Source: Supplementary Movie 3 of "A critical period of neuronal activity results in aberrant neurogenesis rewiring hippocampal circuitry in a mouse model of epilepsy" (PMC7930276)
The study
The authors label adult-born granule cells in the mouse dentate gyrus with injected retroviruses, and test how the activity of these young cells affects their development and the hippocampal circuit, in normal mice and in mice given pilocarpine to induce epilepsy.

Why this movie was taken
It belongs to a set of slice experiments in which GABA was added to the bath and then washed out with fresh artificial cerebrospinal fluid; this movie is cited for the washout. Cells about 2 weeks old carry the calcium sensor GCaMP6f (green, brighter when calcium rises). The 250 µm horizontal brain slices were filmed by widefield fluorescence at room temperature, apparently from sham (non-epileptic) mice. Single panel. The methods give 2 frames per second and 60 s of recording for washout, but the file has 57 frames and no clock, so its real timing is unsure. Scale bar 30 µm.

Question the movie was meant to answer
What does the calcium signal in young granule cells do while added GABA is being washed out?

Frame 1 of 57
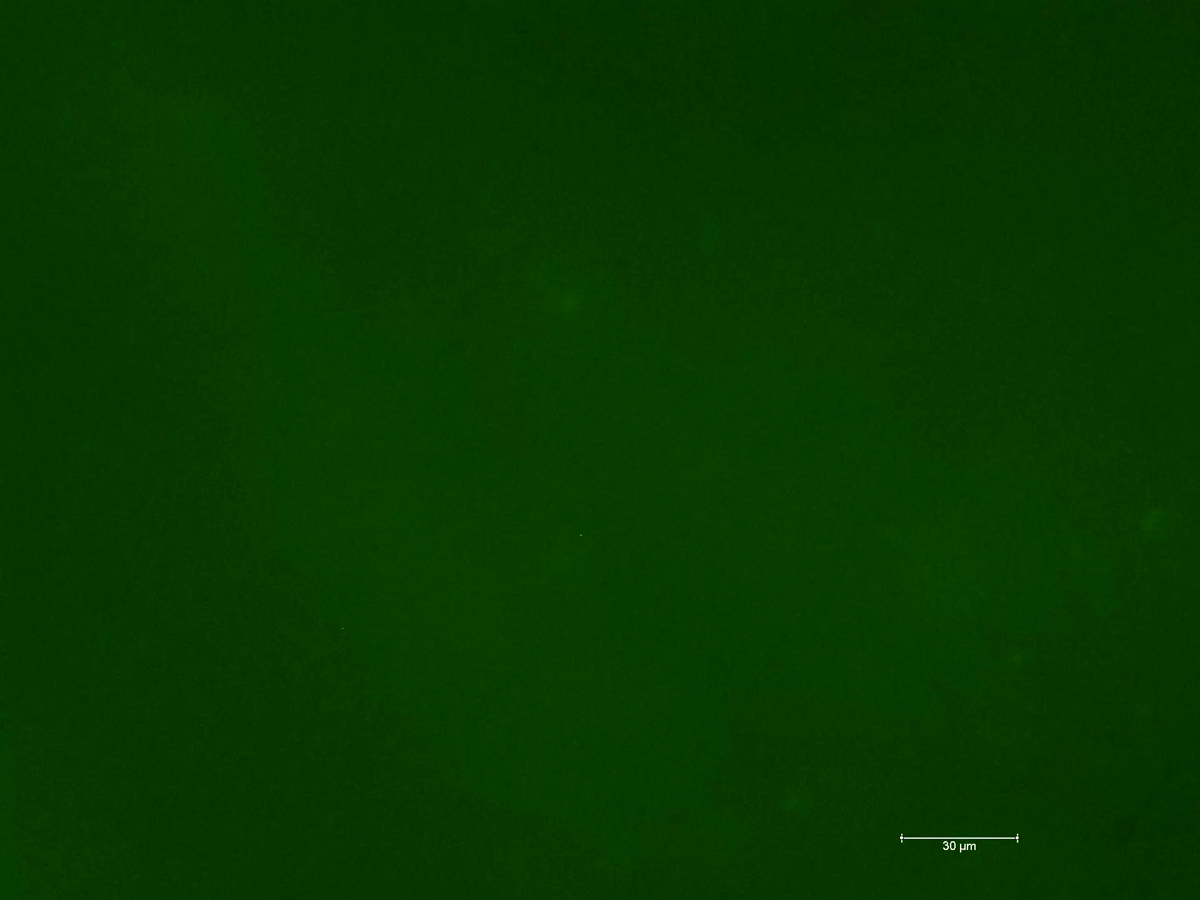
The system is a small, sparse cohort of adult-born granule cells, about two weeks old, embedded among mature granule cells in the dentate gyrus. At this age, other work shows, GABA reaches them before much glutamatergic input does. NKCC1 keeps their internal chloride high, so opening GABA-A receptors lets chloride leave and depolarizes the cell. That can open voltage-gated calcium channels, and GCaMP6f reports the calcium entry. As the cells mature, KCC2 lowers chloride and GABA becomes inhibitory. Washout tests whether the calcium signal depends on the added GABA: if GABA is driving it, calcium should fall as the transmitter leaves; if GABA is clamping or shunting the cells, activity could return.

At this moment the young cells show little calcium signal. Only a few faint, blurred spots, probably labelled somata or processes, rise above a diffuse haze that is likely out-of-focus and tissue fluorescence from the thick slice. No cell is clearly outlined, but GCaMP6f is dim at resting calcium, so quiet labelled cells could be present unseen. One frame cannot say whether calcium has already fallen from a GABA response or was low throughout, nor how much GABA remains in the tissue.

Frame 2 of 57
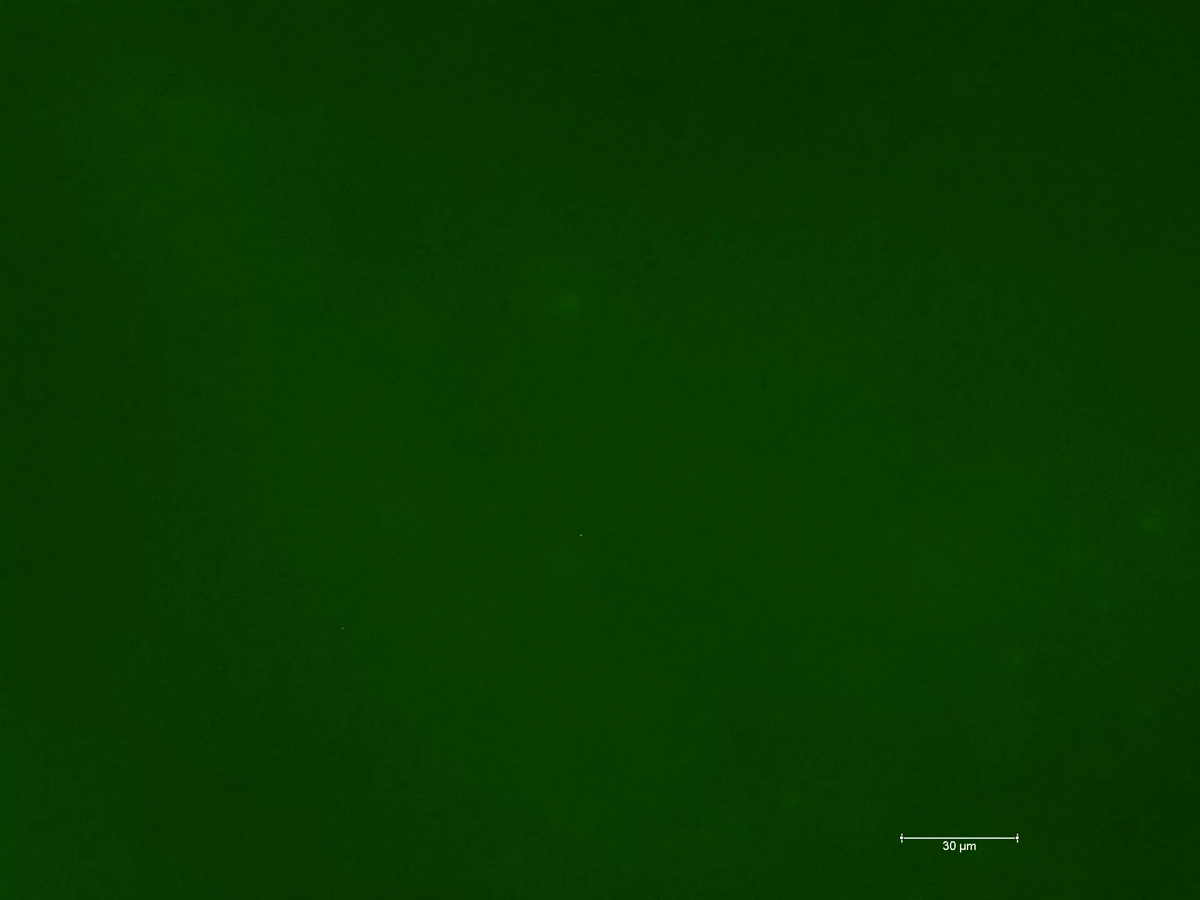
The young granule cells did not visibly change their calcium between these two frames. The same few faint spots, about 2–6 µm across at half brightness, stay in place at about the same level, and the slight shift in the haze is spread across the tissue with no cell outlines, so it is not a cellular response. Even the broadest spots are narrower than a granule cell soma of roughly 10 µm, so they may not be somata.

If the frames are about half a second apart, which is unsure, this steadiness rules out little. GCaMP6f can report a burst of calcium entry within that time, so no visible cell began a large transient here. GABA, however, must diffuse out of a 250 µm slice and be taken up by transporters, which probably takes many seconds or longer, so its level around the cells has likely barely changed. The persistent spots could be cells at resting calcium, cells with steady raised calcium, or autofluorescence; only a later change would separate these.

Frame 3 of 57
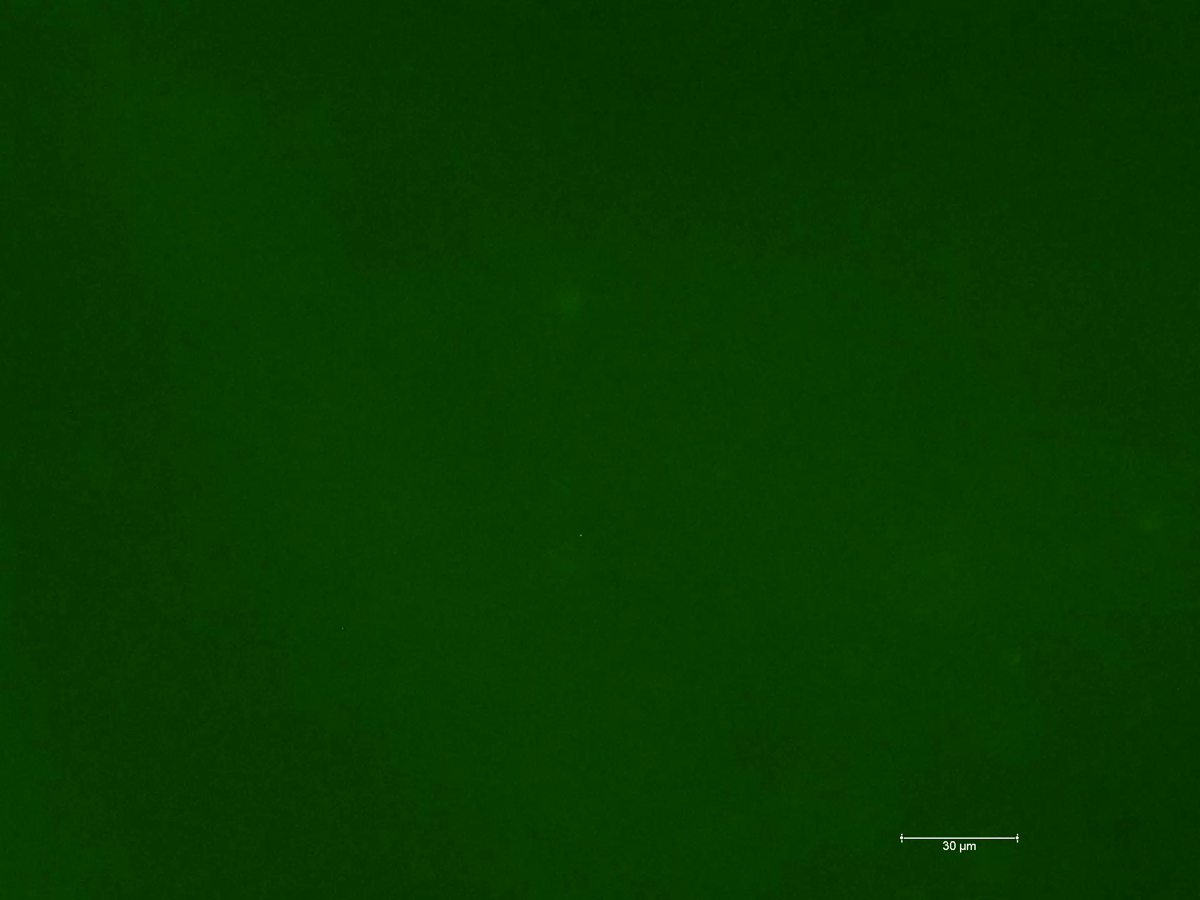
The young granule cells again held their calcium steady: the same faint spots stay in place, and the slight differences in their brightness are no larger than the flicker in the surrounding haze. No labelled cell visibly started a transient, and the cells did not dim together as they might if a shared GABA-driven calcium rise were ending.

Three flat frames, perhaps only a second or so, are still a short sample. Two-week-old granule cells in a slice probably fire rarely, since they have few glutamatergic inputs, and room temperature slows channels and transporters further. Silence is therefore expected whether residual GABA is shunting them, their GABA response has already faded, or their calcium was never raised. The steadiness does make a fast calcium decay under way at this moment less likely, at least in the cells bright enough to see.

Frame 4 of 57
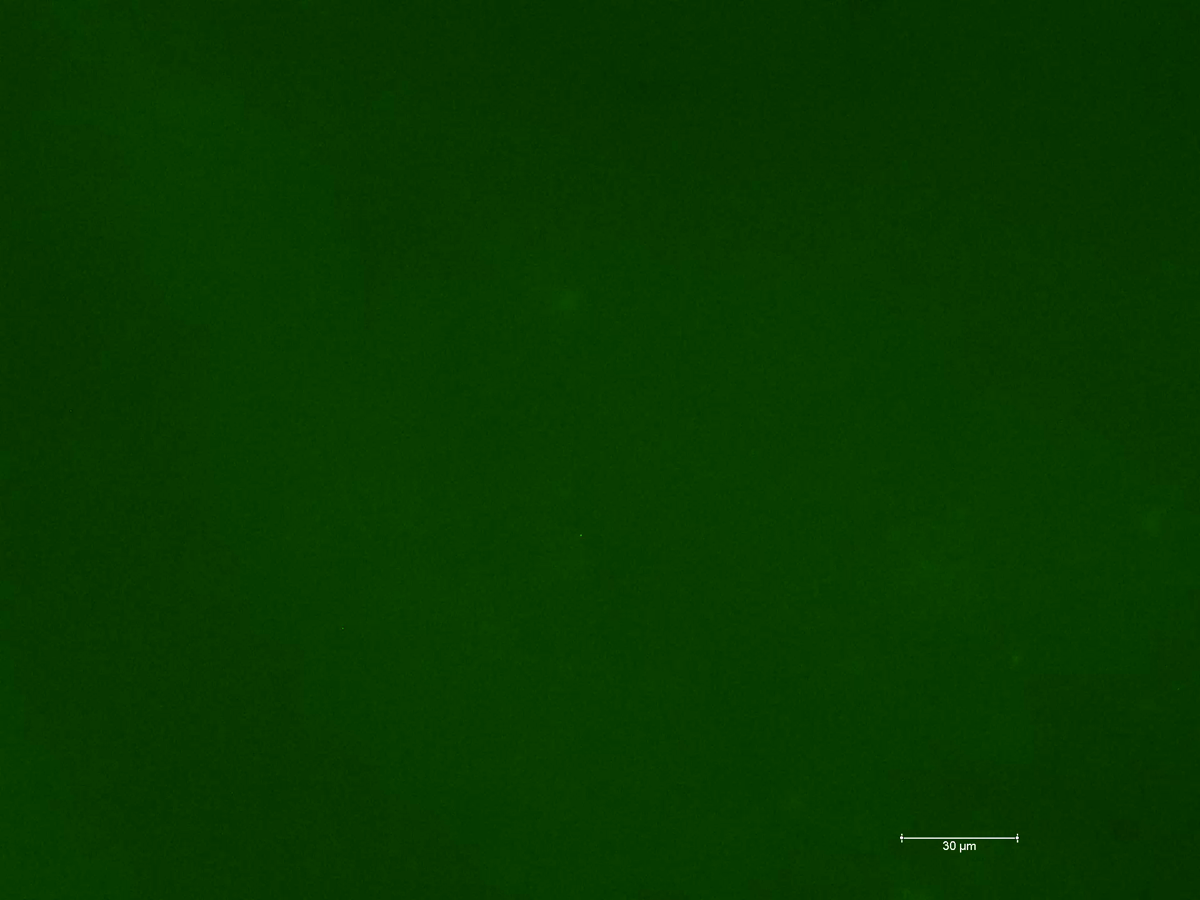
The young granule cells still show no shared change in calcium. The most soma-like spot holds its level. Of the two fainter spots near it in the tissue, the smallest looks slightly sharper while its neighbour looks slightly weaker. These opposite shifts are within the flicker seen so far, so I would not call either one a transient or a decay. If GABA leaving the tissue were ending a common depolarization, the cells should instead dim together, though not necessarily in step, since washout depends on each cell's depth.

The smallest spot is only about 2–3 µm across, far below the size of a granule cell soma. It is more likely a piece of dendrite or an autofluorescent granule. If it is a dendrite, a brightening that lasts over the next frames could mean local calcium entry; one frame cannot show that.

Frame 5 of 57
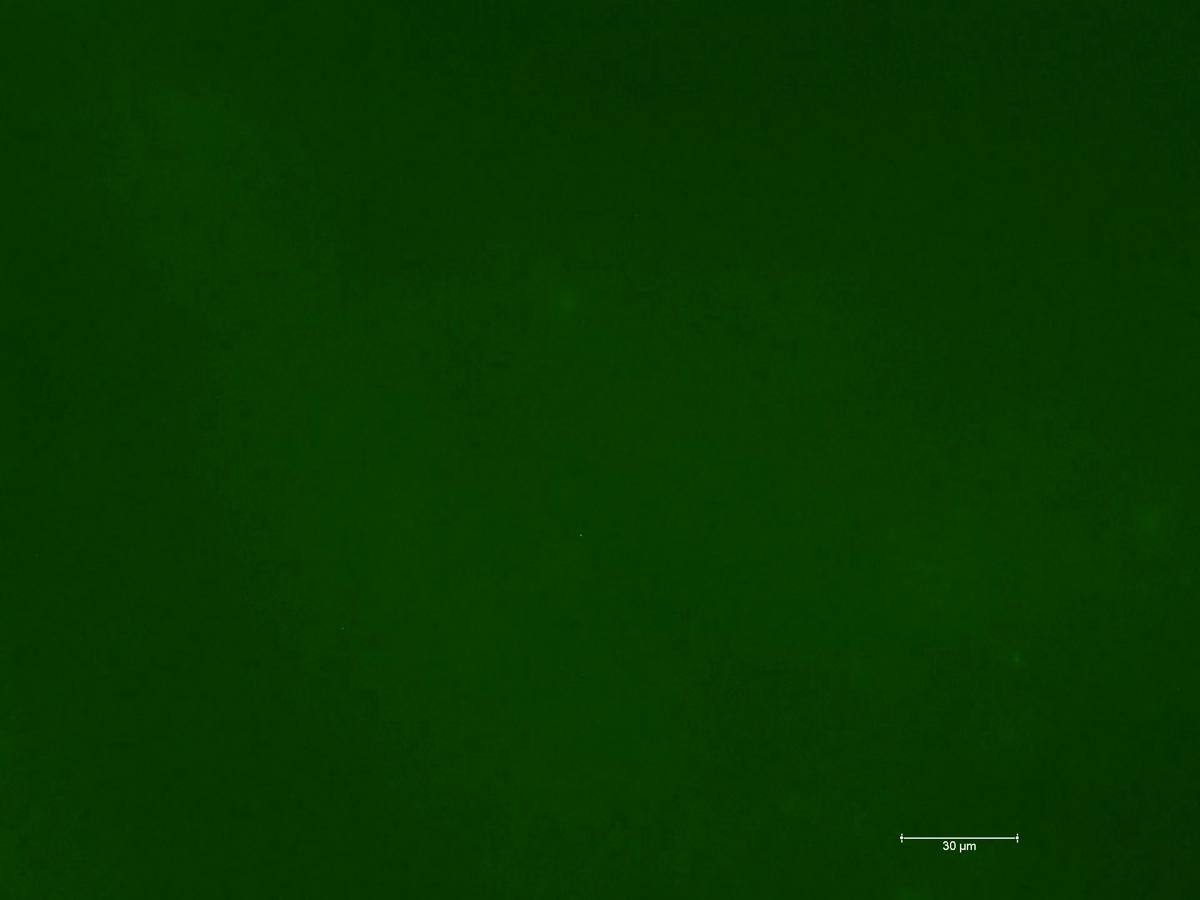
The young granule cells still show no calcium event. The smallest spot and the most soma-like one both stand out more clearly than in the last frame, but mainly because the haze around them has fallen; neither spot became brighter in itself. This contrast change therefore does not show local calcium entry into a dendrite, which would have to brighten the dendrite itself.

The haze fell over most of the field in this single step, by about 4%, with no cell outlines. Only the sparse virus-labelled cells carry the sensor, so most of that haze is probably tissue autofluorescence and scattered light, and an abrupt drop shared across the field is more likely a recording or video-coding change than calcium leaving the cells. The visible spots report neither a shared calcium fall nor a return of activity.

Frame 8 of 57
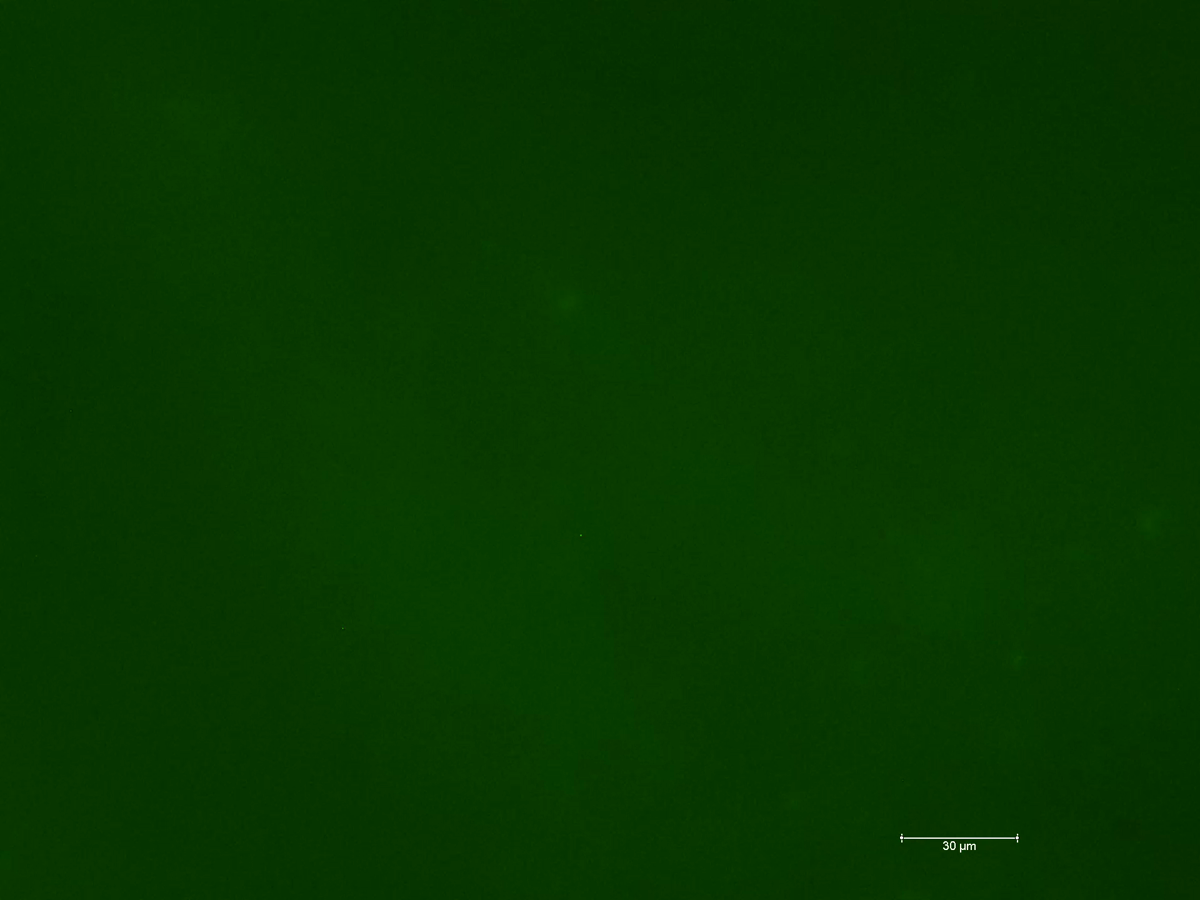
The young granule cells still show no clear calcium event. The most soma-like spot and its two fainter neighbours stay in place through these frames, with only small changes in brightness. A few even weaker spots near them are slightly easier to see now, but they are barely above the haze, and the haze around them has itself dimmed, so I would not read them as cells becoming active.

The haze looks a little dimmer in places, but its pattern shifts from frame to frame without cell outlines. That does not show calcium being cleared from the cells by pumps and exchangers, which should appear as fading somata or processes.

These frames do not show when fresh fluid reached the cells, so the steadiness fits low resting calcium at either high or falling GABA.

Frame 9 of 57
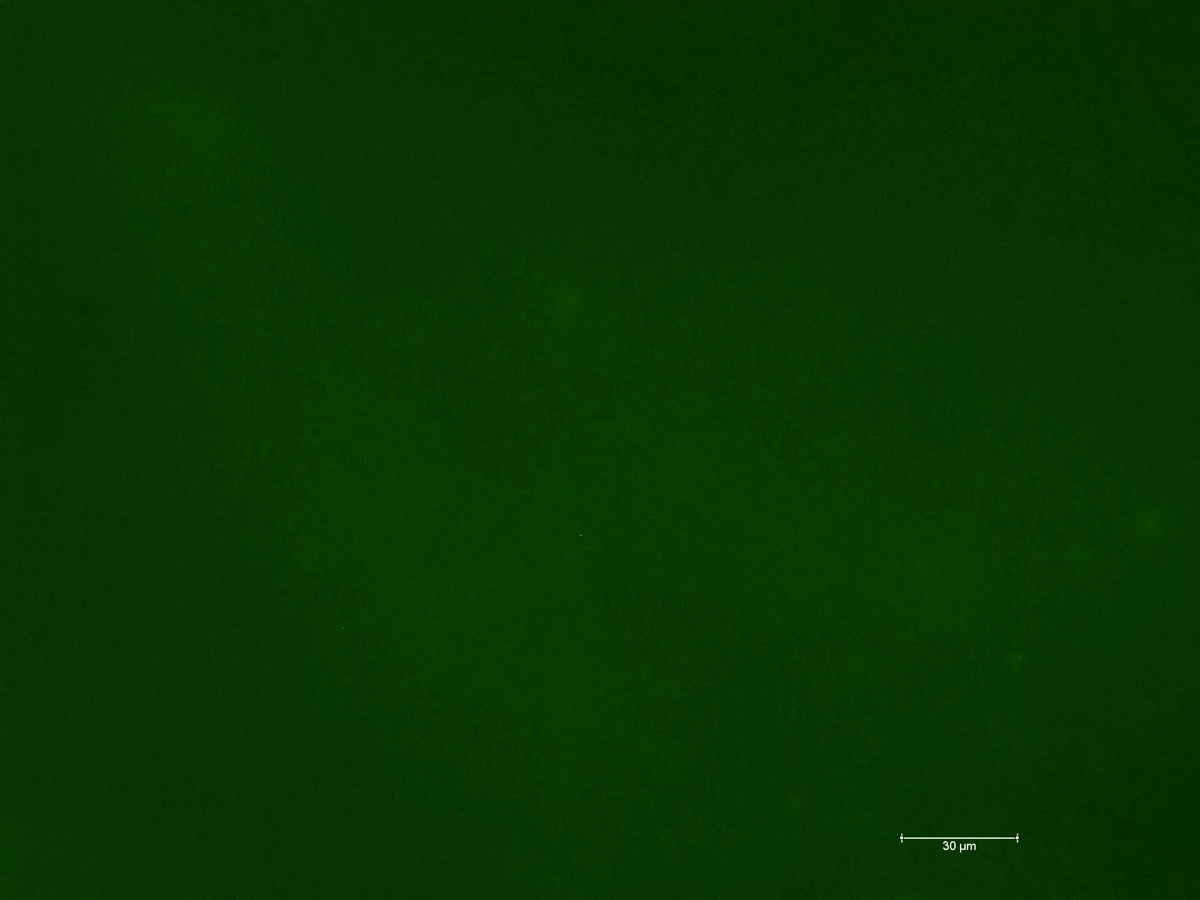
The young granule cells show no calcium event over this interval. The most soma-like spot, the smallest one and the weak neighbour between them all hold their level. A calcium fall caused by GABA leaving should appear as lasting dimming in every responding cell, and none of these spots dims.

The broad patches of haze that shifted most contain no soma or process, so they report no identifiable cell's calcium. The one sharp, fixed point among them is far too small for a soma and is probably a camera pixel.

The cells' quiet still fits low resting calcium, with too little depolarization to open many calcium channels. It cannot show whether GABA is still bound to their receptors.

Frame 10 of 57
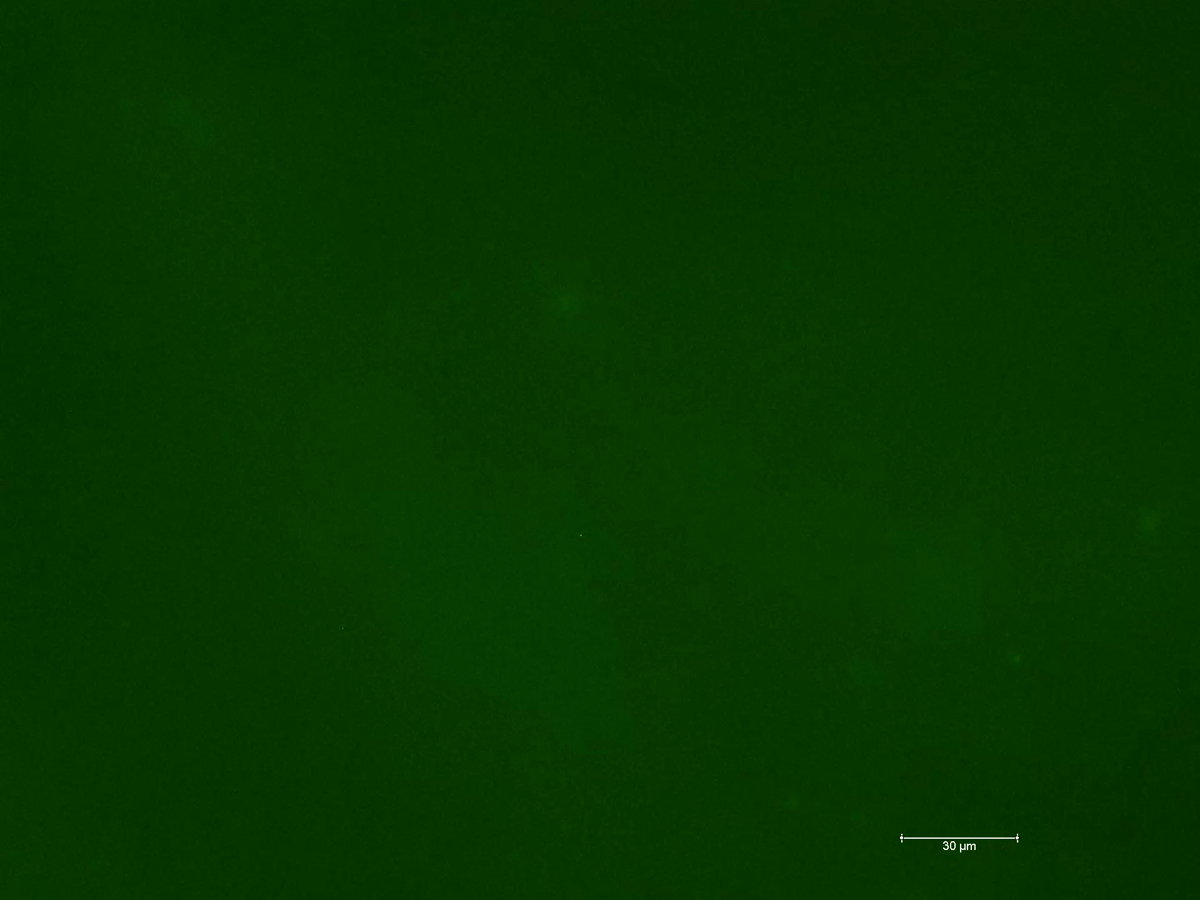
The young granule cells still show no calcium event. The most soma-like spot, the smallest one and their weak neighbour stay in place, with changes no larger than flicker. A diffuse spot far from them, at the opposite side of the tissue, looks slightly clearer, but one frame at this contrast is not enough to call it a cell becoming active.

The largest change is in the haze, where patches have straight, blocky edges that come from video compression and are not cell borders.

Lasting calcium entry would probably keep a soma or process bright over several frames, because GCaMP6f dims only as calcium is cleared. No visible cell does this yet, so washout has so far neither released activity nor ended a visible GABA response.

